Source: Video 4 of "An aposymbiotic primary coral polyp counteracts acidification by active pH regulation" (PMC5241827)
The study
The authors image pH in live primary polyps of the coral Acropora digitifera, without symbiotic algae, settled on a glass-based dish. They look at the subcalicoblastic medium (SCM), the extracellular calcifying fluid between tissue and skeleton, when the surrounding seawater is acidified with HCl.

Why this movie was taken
It is one of the acidification recordings. A whole polyp is viewed from below by confocal microscopy (10x). Seawater contains the pH-sensitive dye HPTS, which cannot enter cells, so black regions are coral tissue; the fluorescent patches within the polyp outline include the SCMs. Pseudocolour gives pH (total scale) from 7.0 (blue) through green and yellow to 9.0 (red-orange). According to the methods, acidified HPTS seawater (pH 7.0–7.2, also carrying Alexa Fluor 568, not the signal displayed here) is added 4 min after recording starts. One image per minute; printed clock 0 to 1 h. Scale bar 100 µm.

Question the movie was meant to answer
How does pH in the SCMs behave over time and across the polyp when the surrounding seawater is acidified?

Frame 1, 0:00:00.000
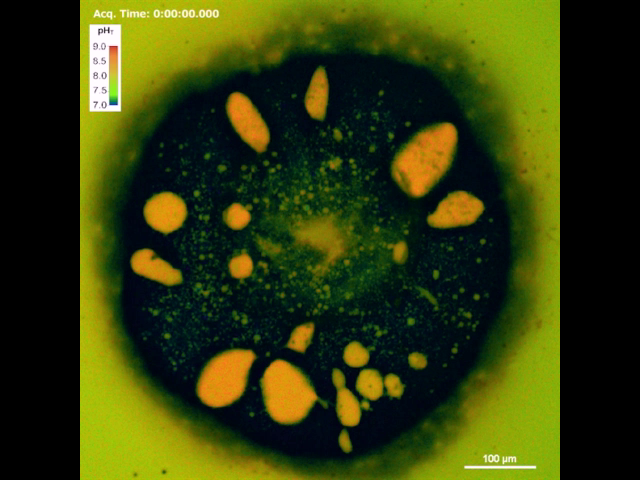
This is the underside of a young coral polyp, where the calicoblastic epithelium, the tissue layer facing the dish, builds the skeleton. HPTS cannot enter cells, so the tissue is a dark disc roughly half a millimetre across. The dye lights up fluid spaces within it, including pockets of SCM trapped between epithelium and substrate. Dye in these pockets suggests that it seeps between cells, a route that ions could share.

In other corals, calicoblastic cells are thought to raise SCM pH by pumping protons out, probably with a Ca²⁺-ATPase that brings calcium in. Higher pH turns bicarbonate into carbonate and favours aragonite. The acid, due at 4 min, will test whether the cells can hold that gradient when the seawater becomes proton-rich.

At this baseline the polyp is already maintaining the gradient: the large pockets read about pH 8.3–8.4, against roughly 7.8–8.0 in the seawater outside. A cluster of small peripheral pockets and one small inner pocket read lower, about 8.1–8.2, so the alkalinization is widespread but not equal everywhere. Most large pockets lie toward the periphery, several elongated along the polyp's radii. Dark specks inside some pockets may be crystals. The hazy central patch could be coelenteron fluid above the focal plane, and the tiny dim dots are too small and faint to assign or to give reliable pH.

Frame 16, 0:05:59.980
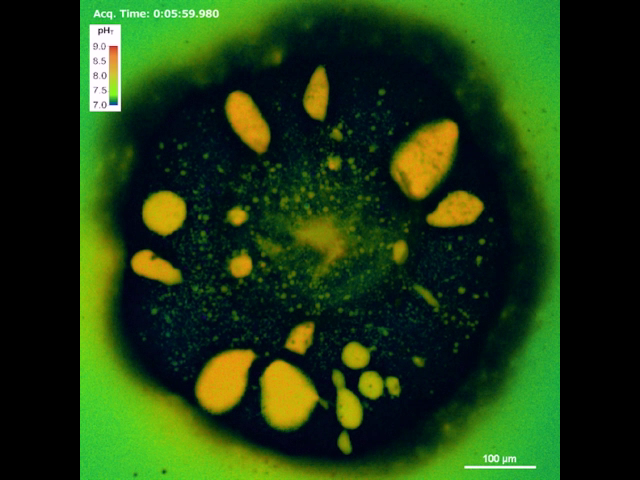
The calicoblastic tissue now faces the acid challenge and is cushioning the SCM, though not isolating it. Seawater and pockets held steady through minute 4. The seawater drops at minute 5 and is near pH 7.2 around most of the polyp by minute 6, but still about 7.5 along one margin, where mixing lags. Most large pockets have slipped only from about 8.3–8.4 to 8.1–8.3, so the pH step across the tissue has grown. Slow acid entry, continued proton removal and SCM buffering could each contribute.

The fall within two minutes suggests a fairly direct route inward: seawater ions seeping between cells, or CO₂ released by the HCl crossing membranes. In a companion recording of another polyp, a tracer dye added with the acid reaches the peripheral pockets within one to two minutes of surrounding the tissue, so a leak is plausible. The response is mildly uneven: the round marginal pocket and the large pocket beside the peripheral cluster each lose nearly 0.3. The cluster reads lowest, about 7.9–8.0, mainly because it began lower.

The pockets are also being remodelled: one small inner pocket shrank before the acid, another near the cluster shrank afterward, and several large ones widened slightly. The polyp's blurred outer margin shifted too, suggesting tissue movement.

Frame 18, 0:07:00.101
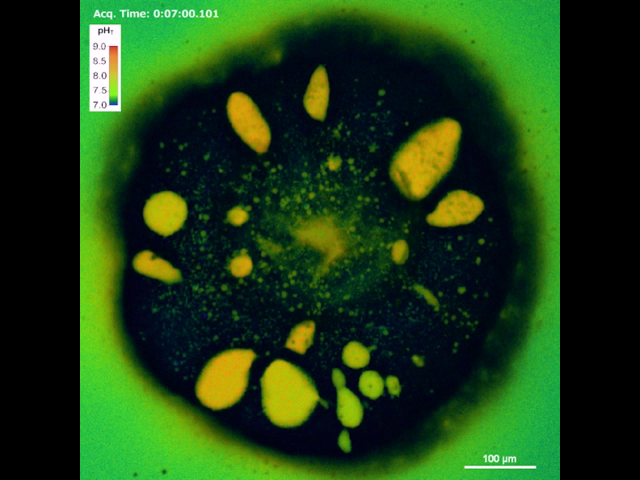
Acid equivalents are still reaching the SCM faster than the calicoblastic cells can remove them. Seawater stays near pH 7.2 around most of the polyp and falls toward 7.3 along the lagging margin, while the pockets keep falling well above it, so the tissue delays equilibration. The peripheral cluster is now near 7.7–7.9 and the round marginal pocket about 8.0, while many others remain around 8.0–8.2. The outermost pocket of the chain in the cluster falls fastest, from about 7.9 to 7.5.

Two large neighbours are separating slightly: the one beside the cluster reads about 8.0, its twin about 8.1. Size and distance from the margin are similar, so local junction leakiness or proton removal may differ. The less acidic twin also lies nearer the margin where the seawater acidified later, so uneven acid arrival could explain part of it. The lower twin has a spur pointing toward the cluster, so a shared leaky region or fluid link is possible but unproven.

The polyp's margin draws inward and several marginal pockets shift with it, suggesting slight contraction. One tiny inner pocket has nearly vanished, probably closed by tissue pressing onto the substrate.

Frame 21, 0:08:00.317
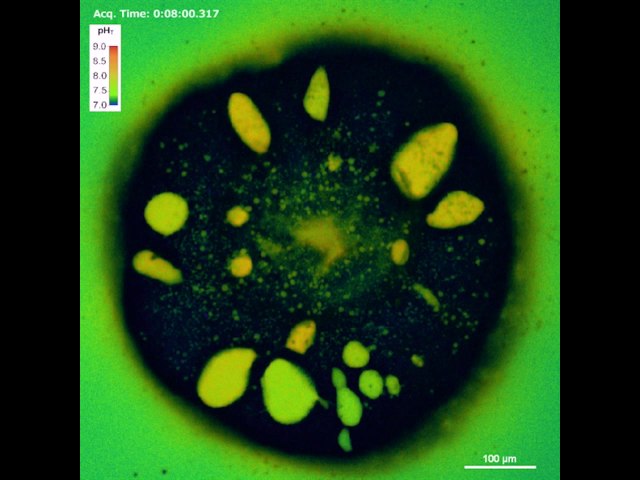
The calicoblastic tissue is losing ground at more sites: acid equivalents still enter the peripheral SCM faster than they are removed or buffered, with seawater now near 7.2 all round. The cluster's rounder pockets read about 7.5–7.7 and the chain's main pocket about 7.4, while the chain's outermost pocket, at about 7.2, has already lost its gradient. The large neighbour beside the cluster drops to about 7.7. That neighbour's twin has begun to follow, at about 7.9, so their difference is at least partly one of timing rather than lasting resistance.

A rough radial pattern is emerging, with several small inner pockets still near 8.0 and the central haze near 7.8. Acid may arrive mainly from the margin, through the tissue edge or between cells near it; if the haze is coelenteron fluid, the gut cavity is not yet an obvious source. Local properties still matter, because the speckled pockets and one elongated marginal pocket also stay near 8.0 while that pocket's slender neighbour drops to about 7.8–7.9.

The polyp contracts further, its imaged area shrinking by roughly a tenth in this minute. Its blurred margin pulls in, most clearly beside the largest speckled pocket, whose outer tip retreats with it.

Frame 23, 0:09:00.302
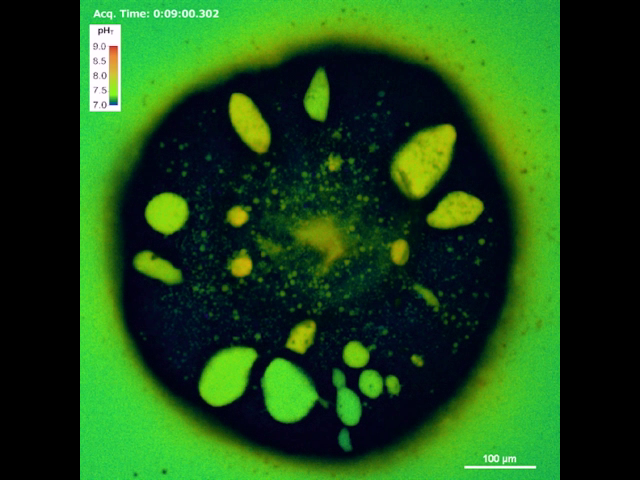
The calicoblastic tissue has now nearly lost its pH gradient in one peripheral sector, and SCM elsewhere keeps acidifying although seawater pH is almost steady near 7.2. The spur-bearing large pocket and the chain in the cluster fall to about 7.1–7.2, matching seawater. Proton removal there is evidently overwhelmed or has slowed. The spur-bearing pocket's twin drops by nearly 0.6 in this minute, to about 7.3, so a large volume gives little lasting protection. Seawater-like carbonate buffering is weakest near pH 7.5, so the steep fall need not mean the epithelium has become leakier.

The cluster is not one unit: its rounder pockets remain near 7.3–7.5. That the chain and spur-bearing pocket fall together favours a shared leaky region, though still without proof of a connection.

The two speckled pockets slip to roughly 7.8–7.9, as does the small inner pocket beside the twins. Other small inner pockets stay near 7.9–8.0 and the central haze near 7.7, sharpening the radial pattern. The margin still draws inward beside the largest speckled pocket.

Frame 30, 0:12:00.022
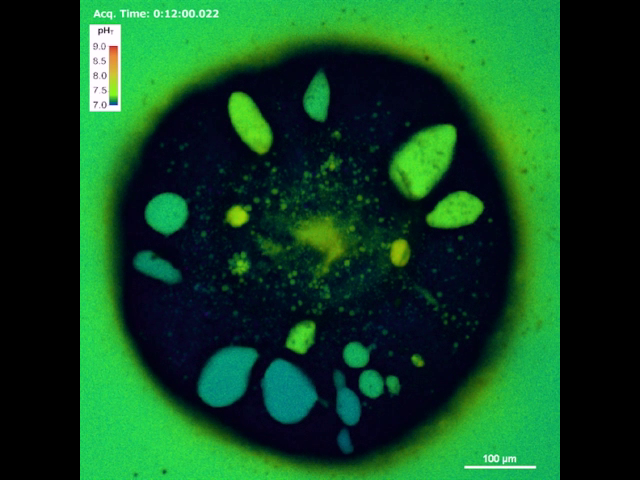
The calicoblastic tissue now encloses SCM that is slightly more acidic than the seawater: the gradient has reversed in the peripheral twins and the nearby chain. These pockets pass seawater pH by about minute 10–11 and reach roughly 7.1, while seawater stays near 7.15. The round and slender marginal pockets are following, at about 7.1. The step is less than 0.1 unit, but their hue is clearly distinct from seawater's.

My earlier picture of acid seepage overwhelming proton removal is therefore incomplete, because passive mixing with the seawater displayed would stop at its pH. Respiratory CO₂ trapped in these pockets, or low SCM alkalinity at high CO₂, could carry pH lower. Aragonite precipitation would also release protons, but no crystal growth is visible. In the companion polyp, acidified in the same way, pockets bottomed out well above the seawater, so reversal is not inevitable.

The speckled pockets fall to about 7.2 and the central haze to about 7.3, while two small inner pockets remain near 7.6–7.7, so the radial difference persists there. One small inner pocket breaks abruptly into dots between minutes 11 and 12, and a slender one nearly disappears. Tissue probably pressed onto the substrate, so some scattered dots may be residual SCM.

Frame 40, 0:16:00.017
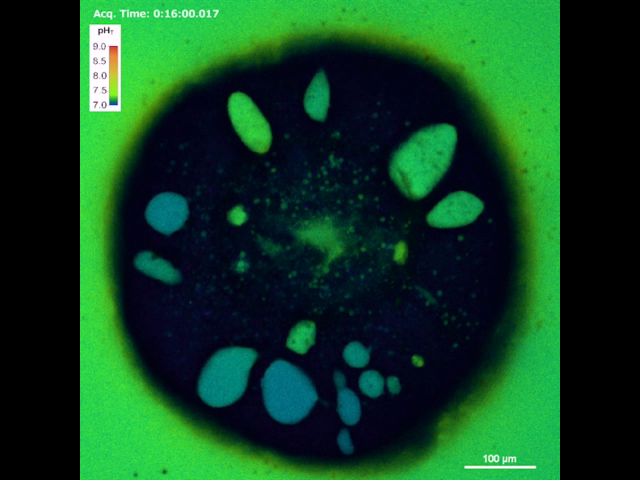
The acid load has now reached the inner SCM and central fluid, and the earliest-acidified pockets are levelling off. The calicoblastic tissue has therefore delayed acidification by site rather than kept a resistant core: the central haze, the round inner pocket and one elongated marginal pocket fall to about 7.15, like the seawater, and the speckled pockets to just below it. One small inner pocket, at about 7.2, is almost the last above seawater.

The twins and chain hold steady at about 7.1, and the round marginal pocket joins them, so the reversed gradient spreads to most of the periphery. Acid gain and removal are probably nearing balance there, with stronger carbonate buffering at this low pH also slowing change; no site yet shows a clear rise. The central haze was never lower than these pockets, so it is an unlikely source of their excess acid.

The polyp relaxes slightly, its margin easing outward. The small inner pocket that still exceeds seawater narrows abruptly between minutes 15 and 16, probably as tissue presses onto the substrate.

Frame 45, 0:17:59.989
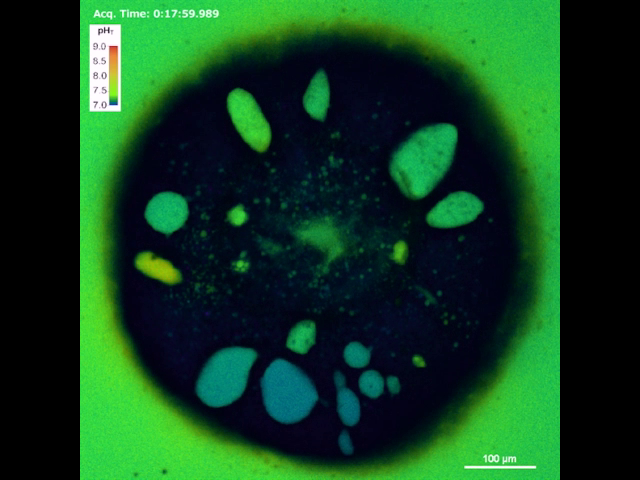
The calicoblastic tissue has abruptly re-alkalinized one marginal sector while the acid challenge continues. Between minutes 17 and 18, the slender marginal pocket jumps from about 7.1 to 7.7, and its round neighbour edges up from its low. Seawater stays near 7.2 and the central haze near 7.1, so simple mixing with either could not carry the slender pocket so high. Restarted or increased proton removal there is the best explanation, probably by Ca²⁺-ATPase, although bicarbonate supply could contribute: both a Ca²⁺-ATPase and a bicarbonate–chloride exchanger have been localized in calicoblastic cells of another coral (PMC6379376). Weak buffering near pH 7.5 would steepen the rise.

The slender pocket keeps its shape, arguing against bulk fluid exchange. Faint dots just inward and the fragmented inner pocket also shift upward, suggesting that a patch of epithelium switched together.

Elsewhere, the twins, chain and speckled pockets remain at about 7.1. Recovery is therefore local so far, not a polyp-wide response, and an acidified site can regain its gradient. The margin continues easing outward.

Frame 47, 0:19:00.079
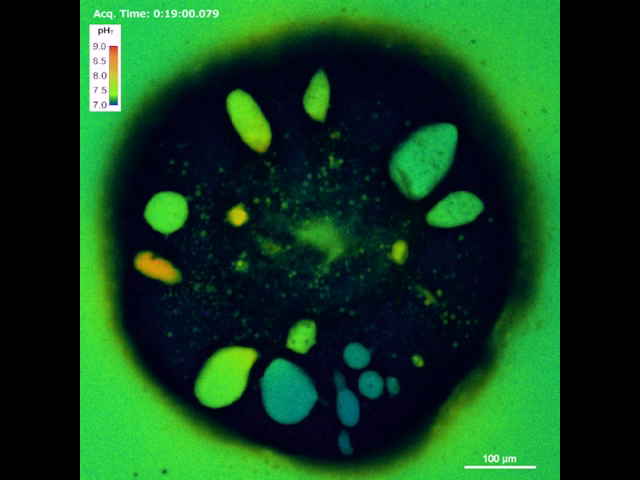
The calicoblastic tissue is spreading its re-alkalinization away from the slender marginal pocket, so what I called a local recovery was the leading edge of a broader one. The slender pocket climbs to about 8.1, within 0.3 of its pre-acid level. Inward of it, the round inner pocket jumps from about 7.2 to 7.9, and pockets on either side along the margin begin to rise: the round neighbour to about 7.2, one elongated pocket and the non-spurred twin to about 7.3. Seawater stays near 7.15–7.2 and pocket shapes hold, so proton removal probably now outpaces acid entry. One small inner pocket on the far side also rises early, so this is not a perfectly ordered front.

The twin's narrow inner tip, near 7.5, is more alkaline than its wide body, near 7.2, and the elongated pocket's inner end, near 7.7, exceeds its outer end. Diffusion should erase such differences within seconds, suggesting ongoing transport across the wall. A narrow tip has more epithelium per volume, though pump density may also vary.

The spur-bearing twin, cluster and speckled pockets, farther from the starting site, barely change. The margin indents beside the cluster, probably a local contraction.

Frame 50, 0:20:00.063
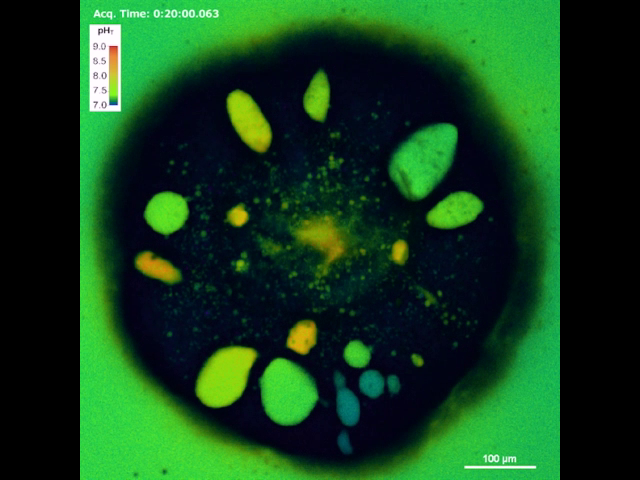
The calicoblastic tissue is carrying the re-alkalinization across the middle of the polyp, against seawater still near 7.15–7.2. The small inner pocket beside the twins jumps from about 7.2 to 8.1, and the central patch from about 7.2 to 7.8. That makes my coelenteron reading of the patch less likely: gut fluid receiving exported protons should not become alkaline so abruptly, so it is probably SCM lying above the focal plane.

The non-spurred twin reaches about 7.7 and the elongated marginal pocket about 7.8. Farther on, the response is only starting: the spur-bearing twin and the innermost round pocket of the cluster reach about 7.2, while the other cluster pockets and the chain stay near 7.1. Distance from the first recovered pocket therefore predicts much of the order, although neighbours rise by very different amounts. The slender marginal pocket holds near 8.1, suggesting that proton removal and acid entry have rebalanced.

The smaller speckled pocket reaches about 7.3; the larger lags near 7.2. The margin beside the cluster bulges back out, so tissue there has probably relaxed, without any recovery of the chain.

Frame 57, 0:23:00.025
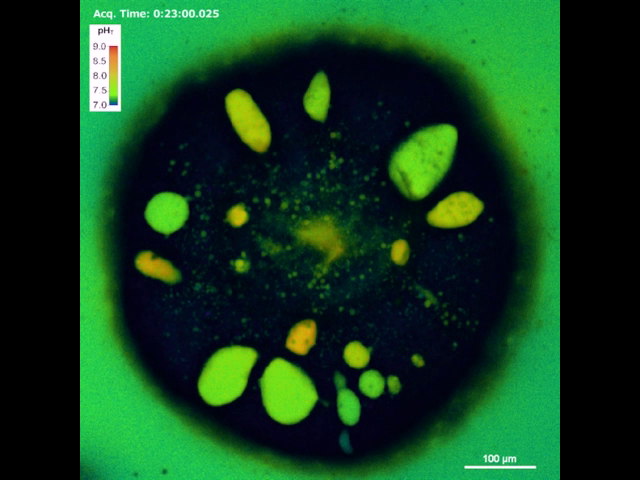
The calicoblastic tissue has completed a wave of re-alkalinization that crosses the polyp, from the slender marginal pocket to the speckled pockets and cluster on the far side. Recovery began at one margin near minute 17 and reaches these last pockets at minutes 20–21, roughly 100–200 µm per minute, a coarse estimate at one image per minute. At minute 21 the cluster's innermost round pocket jumps from about 7.2 to 7.9, the lagging cluster pockets and the chain's main pocket reach only 7.2–7.3, and the spur-bearing twin about 7.4. A signal passing between neighbouring cells could set the timing, while local leak or pump capacity sets the level reached. Pockets that acidified first also tended to recover last, so acid load may contribute to the order. The chain's outermost pocket stays near 7.1.

Most sites then hold or slip: the non-spurred twin eases from about 7.7 to 7.4, so recovery can partly reverse, probably as acid entry again exceeds removal. The smaller speckled pocket keeps climbing, to about 7.9; the larger reaches only 7.3. Seawater remains near 7.15, so these gains are against the outside gradient.

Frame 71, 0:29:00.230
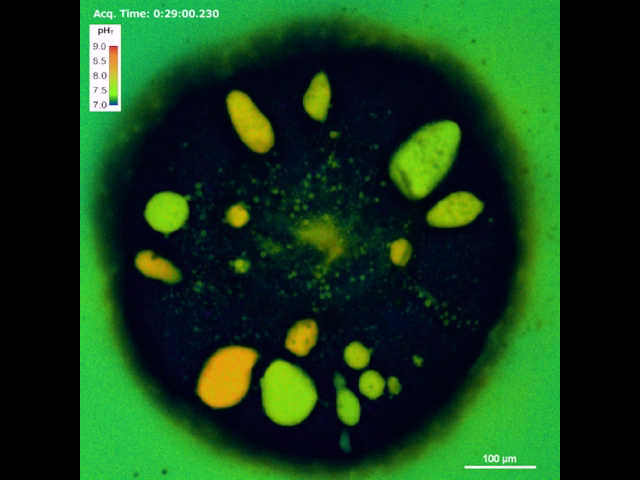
The calicoblastic tissue shows a second, broader recovery. The non-spurred twin climbs steadily from about 7.3 at minute 24 to 8.2, close to its pre-acid level, so the lower balance I inferred was only a pause there. Its rise stays near 0.2 units per minute even above pH 7.5, where carbonate buffering should strengthen again, so its epithelium probably increased proton removal or reduced acid entry, rather than coasting through a weakly buffered range. Seawater stays near 7.15–7.2, too little change to explain this.

Most other pockets gain together, by smaller amounts. The spur-bearing twin goes from about 7.3 to 7.6 as its spur shortens and it rounds up; the lagging cluster pockets reach about 7.7, the round marginal pocket 7.6, the slender pocket opposite the twins 7.8, and the larger speckled pocket 7.5. A shared trigger is therefore plausible, with the size of the response set locally: the twins, close neighbours, now differ by about 0.6 units.

The smaller speckled pocket instead slips slightly, and the chain's outermost pocket stays near 7.1. One tiny pocket near the cluster shrinks, probably as tissue closes onto the substrate.

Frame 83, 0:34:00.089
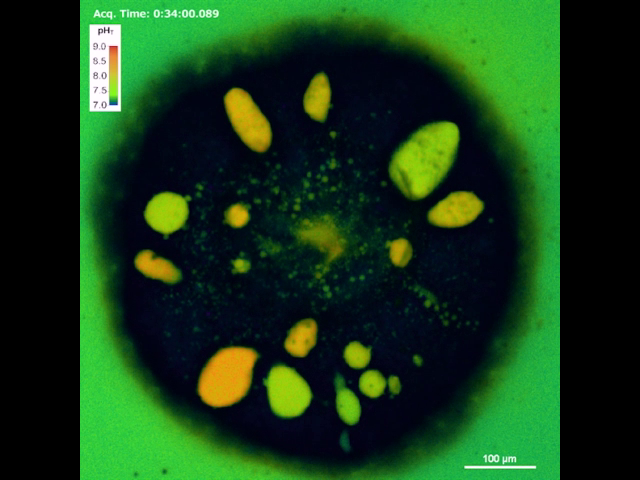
The calicoblastic tissue is now raising pH gradually in many pockets, including those opposite the twins, while seawater stays near 7.2. The smaller speckled pocket climbs from about 7.8 to 8.0, the two elongated marginal pockets nearest the speckled pair gain roughly 0.1–0.2 units, and the larger speckled and round marginal pockets gain about 0.2. Acid removal therefore modestly exceeds entry there, without the earlier sudden jumps; stronger carbonate buffering at higher pH could help slow the approach to balance.

The spur-bearing twin instead loses about a third of its footprint, almost all of it between minutes 32 and 33, retreating on all sides while its neighbours barely move. Local tissue probably presses down and squeezes out SCM, although fluid could be lifted above the focal plane. Its pH stays near 7.7, so no large seawater inflow is evident, and less volume alone does not restore alkalinity. If pumping and leak both scale with wall area, their balance need not change with volume.

The cluster and chain hold nearly steady, the outermost chain pocket still near 7.1.

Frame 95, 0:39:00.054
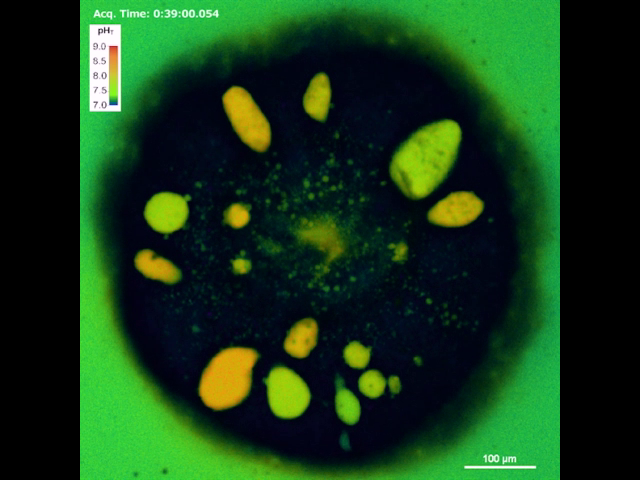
The calicoblastic tissue is now mostly holding its SCM at separate, locally set levels while seawater stays near 7.2. The chain's main pocket shows the balance shifting in small pulses: it rises from about 7.4–7.5 to 7.6 by minute 37 and is back near 7.4 by minute 39, while the spur-bearing twin and cluster stay near 7.7–7.8 and the chain's outermost pocket near 7.1. The non-spurred twin rises slightly to about 8.3, then drifts down to 8.2 with its shape largely kept, so acid entry slightly exceeds removal there. Its late recovery may have overshot a sustainable balance, although its pumping could simply be declining.

The tissue also closes a small alkaline inner pocket on the speckled-pocket side. It shrinks sharply between minutes 34 and 36, then breaks into dim dots, probably as epithelium presses onto the substrate and displaces or divides the SCM. The pocket was near 8.0, so closure does not require acidic SCM. The remnants look less alkaline, but are too faint for secure pH.

The margin on that side spreads outward and the larger speckled pocket's outer end extends slightly, so this closure does not accompany general contraction. Local cell movement is more likely.

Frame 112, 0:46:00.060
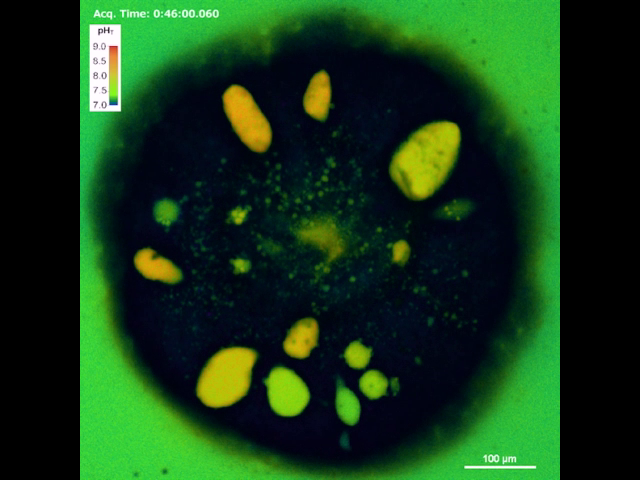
The calicoblastic tissue is redistributing its SCM, closing some pockets while reopening another. The smaller speckled pocket narrows from minute 41, dims by minute 42, and is nearly gone by minute 46. Its dimming while still near 8.0 suggests that epithelium flattens onto the substrate, thinning the fluid until bright dots remain. This strengthens the idea that at least some scattered dots are residual SCM. The round marginal pocket also shrinks and dims, and the round inner pocket breaks into dots from minute 43. These pockets began at different pH, so no shared pH threshold explains closure.

The speckled-side inner pocket that fragmented earlier instead refills from its remnants by minutes 42–44, returning to about 7.9. Closure is therefore reversible, and the refilled fluid is alkaline despite seawater near 7.2, probably because ion transport accompanies refilling.

The larger speckled pocket rises to about 7.9 and the slender marginal pocket opposite the twins to 8.1–8.2, while the non-spurred twin declines toward 8.0. Pumping and leak remain locally balanced.

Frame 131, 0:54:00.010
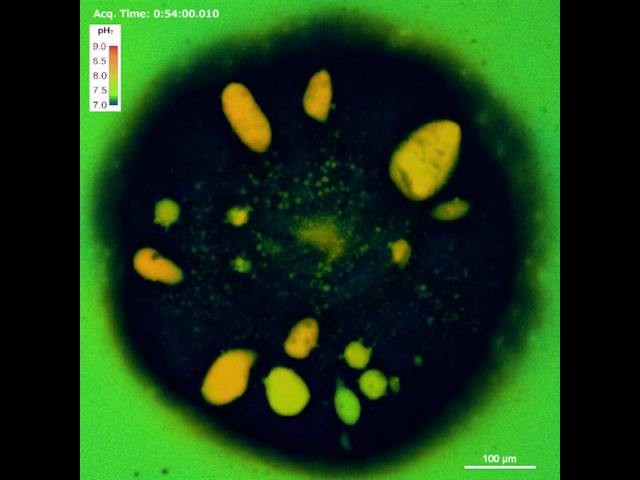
The calicoblastic tissue makes another abrupt push of alkalinization, strongest in the non-spurred twin. That pocket keeps sliding to about 7.9 by minute 49, then jumps to about 8.3 by minute 51, against seawater still near 7.2. This weakens my suggestion that its decline meant an unsustainable balance: its epithelium can return to the same high level, so regulation there looks episodic, probably through bursts of proton removal or a temporary drop in acid entry. The chain's main pocket rises at the same time, from about 7.3 to 7.6, but falls back to about 7.4 by minute 54, so a push need not last.

The twin's footprint shrinks by about a quarter only between minutes 53 and 54, so squeezing cannot have caused the jump. Its pH slips by about 0.15 as the tissue closes in.

The spur-bearing twin rises to about 7.9 and the larger speckled pocket to 8.0–8.1, both gradually, while the rounder cluster pockets mostly change little. The smaller speckled pocket and the round marginal pocket partly refill, both reaching about 7.8–8.0. Their closure was therefore reversible too, probably as tissue lifts off the substrate and fluid returns.

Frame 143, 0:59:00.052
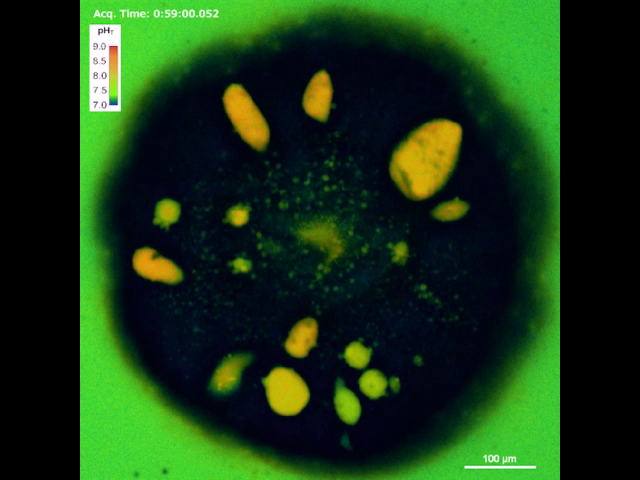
The calicoblastic tissue is closing the pocket it alkalinized only minutes ago, while the lagging spur-bearing twin approaches its pre-acid range. The non-spurred twin narrows further from minute 55, then dims at its outer end and keeps fading to a small, blurred remnant with bright specks, probably as epithelium flattens onto the substrate and thins the SCM. The remnant is too dim for secure pH, so its apparent drop toward 7.9 need not mean pumping failed. In unacidified A. digitifera polyps, small SCM pockets contract and recover but large ones were not seen to disappear (PMC5627507), so near-closure of so large a pocket is notable.

The spur-bearing twin climbs slowly from about 7.9 to 8.0–8.1 against unchanged seawater near 7.2, so acid removal there exceeds entry. Displaced alkaline SCM from its neighbour could contribute, but its footprint does not visibly swell. Between minutes 58 and 59 the chain's main pocket jumps again, from about 7.4 to 7.7.

The small inner pocket on the speckled side that had refilled breaks into dots once more in the same minute. After almost an hour in acid, most large pockets are well above seawater pH; the chain's outermost pocket, near 7.1, never visibly recovered.

